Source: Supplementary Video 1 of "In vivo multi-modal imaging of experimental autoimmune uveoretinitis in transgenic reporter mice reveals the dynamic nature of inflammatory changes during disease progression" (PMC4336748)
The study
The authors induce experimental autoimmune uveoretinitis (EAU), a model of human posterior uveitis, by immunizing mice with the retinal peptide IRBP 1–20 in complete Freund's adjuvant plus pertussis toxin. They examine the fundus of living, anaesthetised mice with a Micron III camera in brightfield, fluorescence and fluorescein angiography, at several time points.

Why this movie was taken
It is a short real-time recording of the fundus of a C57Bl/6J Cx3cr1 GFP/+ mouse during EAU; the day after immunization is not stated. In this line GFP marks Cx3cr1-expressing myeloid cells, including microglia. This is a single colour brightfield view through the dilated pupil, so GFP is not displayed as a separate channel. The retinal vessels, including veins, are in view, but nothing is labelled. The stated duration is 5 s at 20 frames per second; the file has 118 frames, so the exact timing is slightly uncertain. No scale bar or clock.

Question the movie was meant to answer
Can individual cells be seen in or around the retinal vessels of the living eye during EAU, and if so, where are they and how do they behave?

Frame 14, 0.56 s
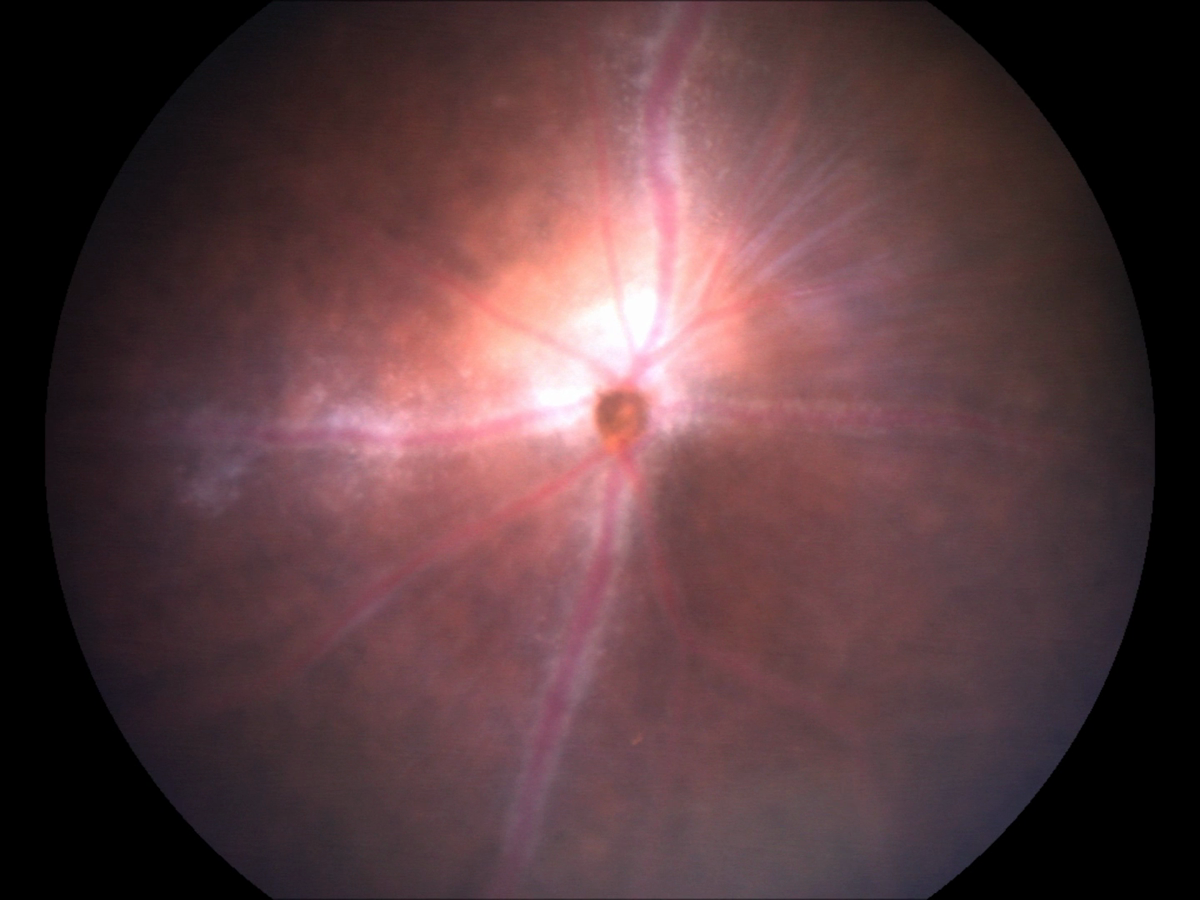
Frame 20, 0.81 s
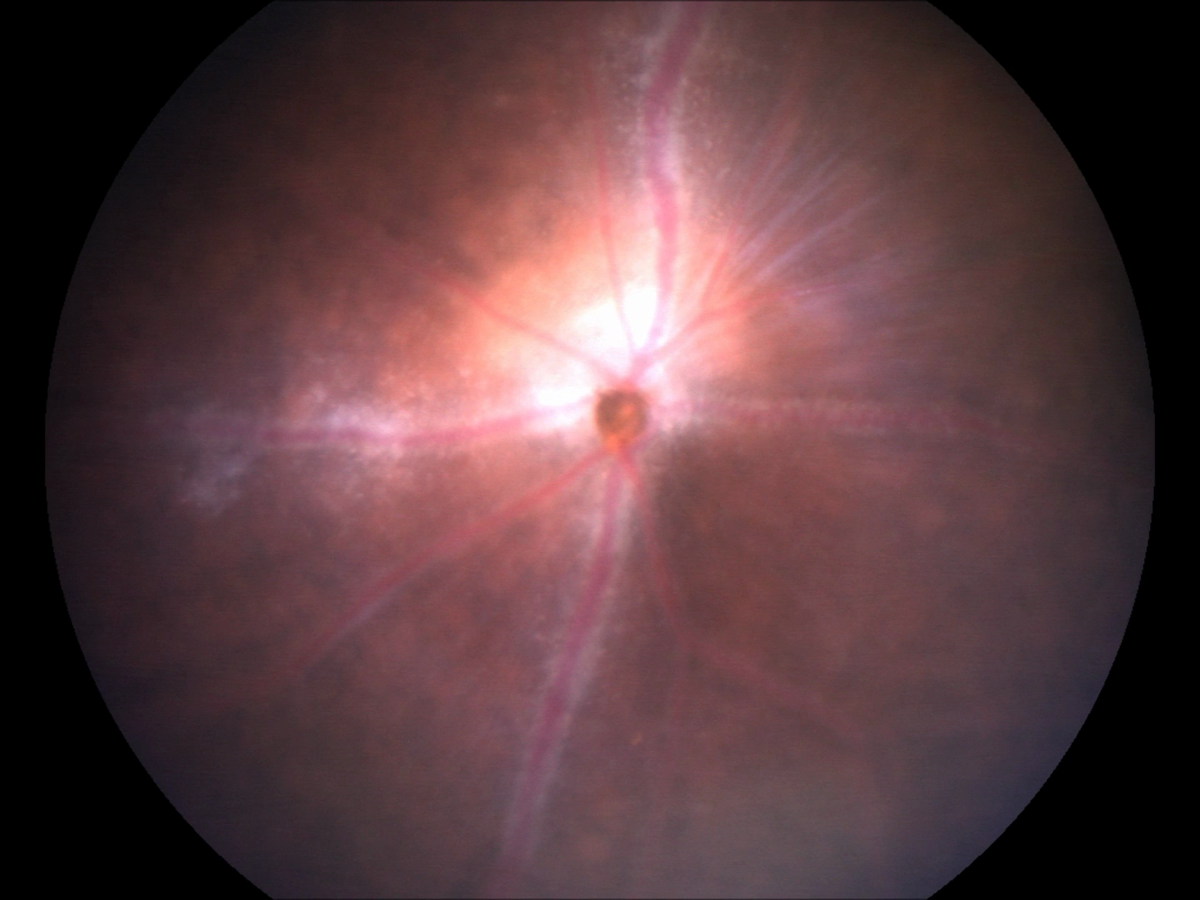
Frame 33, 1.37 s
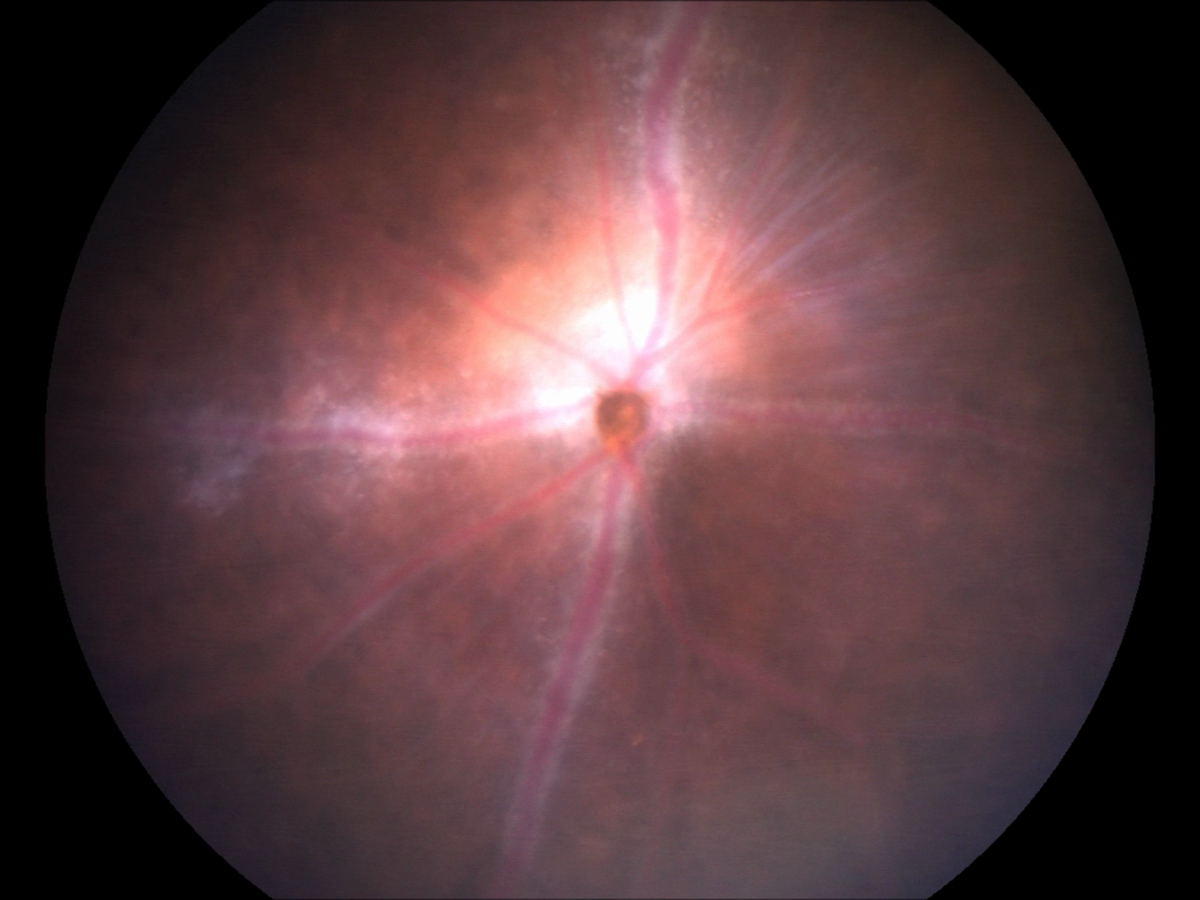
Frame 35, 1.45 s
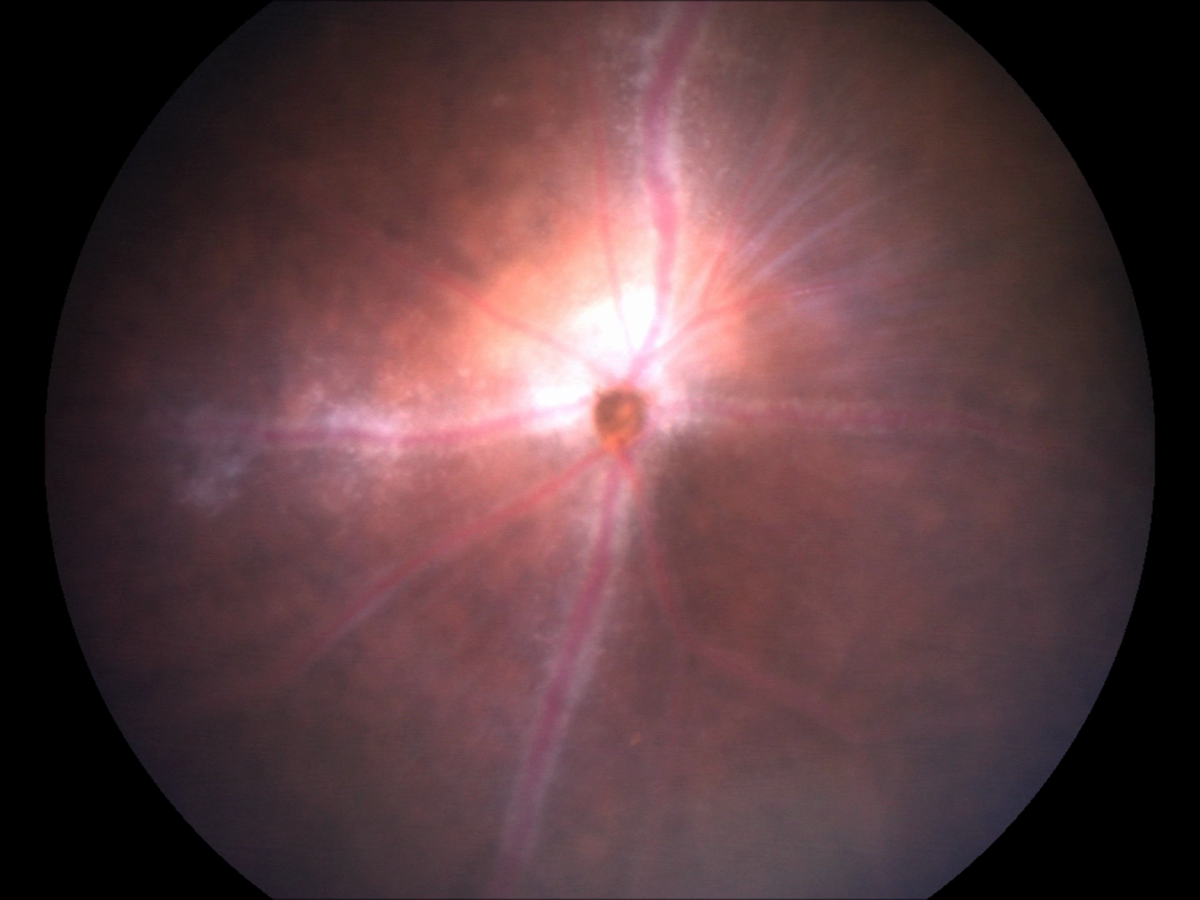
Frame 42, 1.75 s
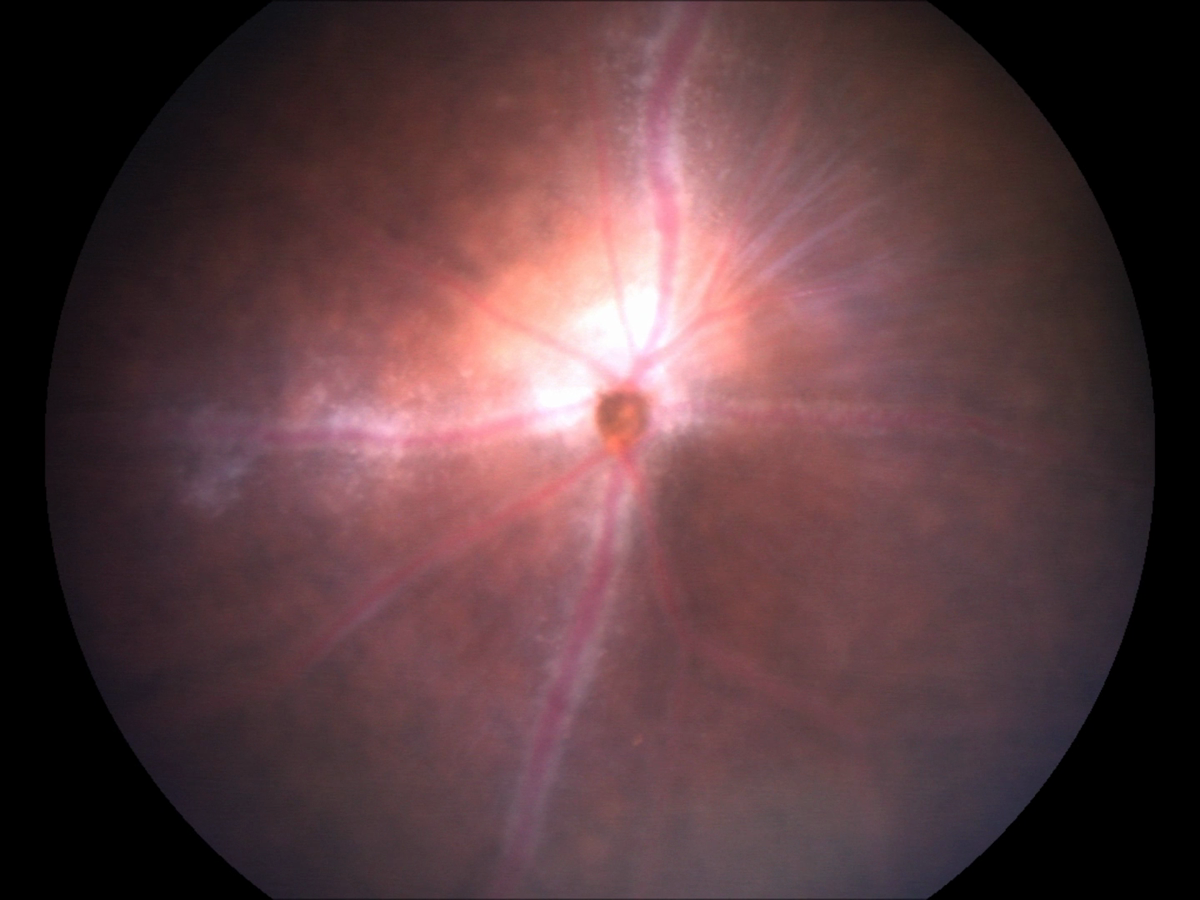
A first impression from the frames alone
Slow, disc-directed stream of single specks in every large vein and no such stream in the arteries. Frames, as tracked in the notes: specks in veins lying in four different directions all move toward the disc at about 0.4 to 0.8 column widths per second, while tissue specks stay still. A common eye movement cannot produce this converging pattern. Knowledge: venous blood drains toward the disc, and selectin-dependent rolling favours venules and veins. Inference: these are rolling leukocytes, apparently seen without any injected dye. Label-free rolling counts could therefore serve as a repeatable activity measure in EAU.

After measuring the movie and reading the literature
White blood cells rolling along inflamed retinal veins
In one mouse eye with autoimmune inflammation, specks the size of cells can be seen without dye creeping along all four large retinal veins toward the optic disc, but not along eight other vessel lines tested, and the authors themselves describe this video as showing rolling leukocytes.

What is missing comes first: this movie has no cell marker, no scale bar, no selectin block and no matched healthy brightfield eye, so cell identity and mechanism are inferred. The motion itself is clear.

Four large vessels wrapped in a pale inflammatory cuff run up, down, left and right from the optic disc. With repeated frames removed and drift corrected, small specks travel along 4 of 4, toward the disc. Kymographs show continuous slanted tracks, and a map of directed motion picks out those four strips inside the field. Of 627 moving track segments, 622 go disc-ward; segments overlap and are not cells. Median speed is near 18 px/s, or roughly 25 um/s at an assumed 1.5 um/px. Both halves of the recording agree. Eight other vessel lines show nothing above background. In two of these, and in tissue, injected specks of similar or lower contrast were recovered, so the absence there is informative.

Across the vein, the signal usually peaks at the two edges of the blood column, dips between, and drops outside. That fits cells rolling on the wall. A few peaks lie at or slightly beyond the measured edge, so cells just outside the vein cannot be excluded by position alone; their speed argues against it. Converging motion rules out eye movement, and frame shuffling abolishes the signal. Near the disc the superior vein also shows some correlation in the wrong direction, in a nearly saturated region.

The only other movie is a naive LysM-eGFP eye in fluorescence. It has no coherent slow stream in 8 of 8 vessels, and the slow segments found in two of them come from cells or spots present for a few frames. It is not a matched control.

The finding is not new. The paper's legend for this file says 'rolling leukocytes in retinal veins', its Results say the video shows rolling, and its Discussion cites dye-based rolling in EAU. Rolling in major veins but not arteries, absent in untreated mice and counted as flux, was reported in endotoxin uveitis, and dye-free rolling was shown later with adaptive optics. The tools add only numbers: a speed, a direction statistic and internal negatives, for one eye. The paper's claim that both GFP-positive and GFP-negative cells roll cannot be judged here, and the proposed use as an activity score is untested. Verdict: real, rightly read as rolling, already in the source, low interest.

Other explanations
1) Eye movement or registration error: under 2%. One shift cannot converge from four sides; other vessels null.
2) Compression or duplicated frames: under 1%. Duplicates removed; frame shuffling abolishes it.
3) Aliased free-flowing blood or red-cell aggregates: about 2%. For: frame rate is low and the signal spans the whole vein width. Against: tracks continuous over many frames and strongest at edges.
4) Cells moving in the perivascular cuff: about 2-3%. For: some maxima sit at or just outside the half-depth edge of the blood column, and image blur prevents depth assignment. Against: signal continues across the blood column and speed is too high for tissue migration (knowledge).
5) Vein pulsation: under 1%; would give edge flicker, not slanted tracks.

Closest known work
Nearest: PMC4336748 (opened, source): same movie, same conclusion, not quantified in the passages read.
PMC2569143 (opened): acridine orange in mouse endotoxin uveitis; leukocytes roll along major retinal veins 'but not along any major retinal arteries', no rolling in untreated controls, flux used as measure. Same pattern; dye, instrument and model differ.
PMC7556865 (opened): label-free adaptive optics shows rolling in inflamed mouse retinal venules, confirmed with anti-Ly6G. Same dye-free principle; instrument and model differ.
Source refs 58, 59 (EAU, acridine orange) known only through the source's text.
Left as new: only the numbers (speed, direction statistic, null in other vessels) from an ordinary fundus camera movie.

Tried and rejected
Tests that could not be run: cell marker, selectin block, naive brightfield eye, scale calibration. Tests run: drift, duplicates, dim frames and edge effect; frame shuffle and speck injection (16); position against the blood column, both halves, six further vessel lines (28). First track script returned nothing (10), replaced by 16. Results against or untidy: 5 of 627 vein segments go away from the disc; the lower-right control had 15 moving segments, 10 of them away (16); away-correlation reached 0.23 in the superior section nearest the disc, where the image is near saturation (28); lumen edges could not be found in the left section nearest the disc (28); naive SE and SW segments (22), explained by brief cells or spots (29); colour did not separate arteries from veins (17). My first draft said 'nothing else lights up' on two fully tested vessels; now eight lines are tested. Searches for another brightfield dye-free fundus report found none (12, 13, 19, 20, 23), which is weak evidence.

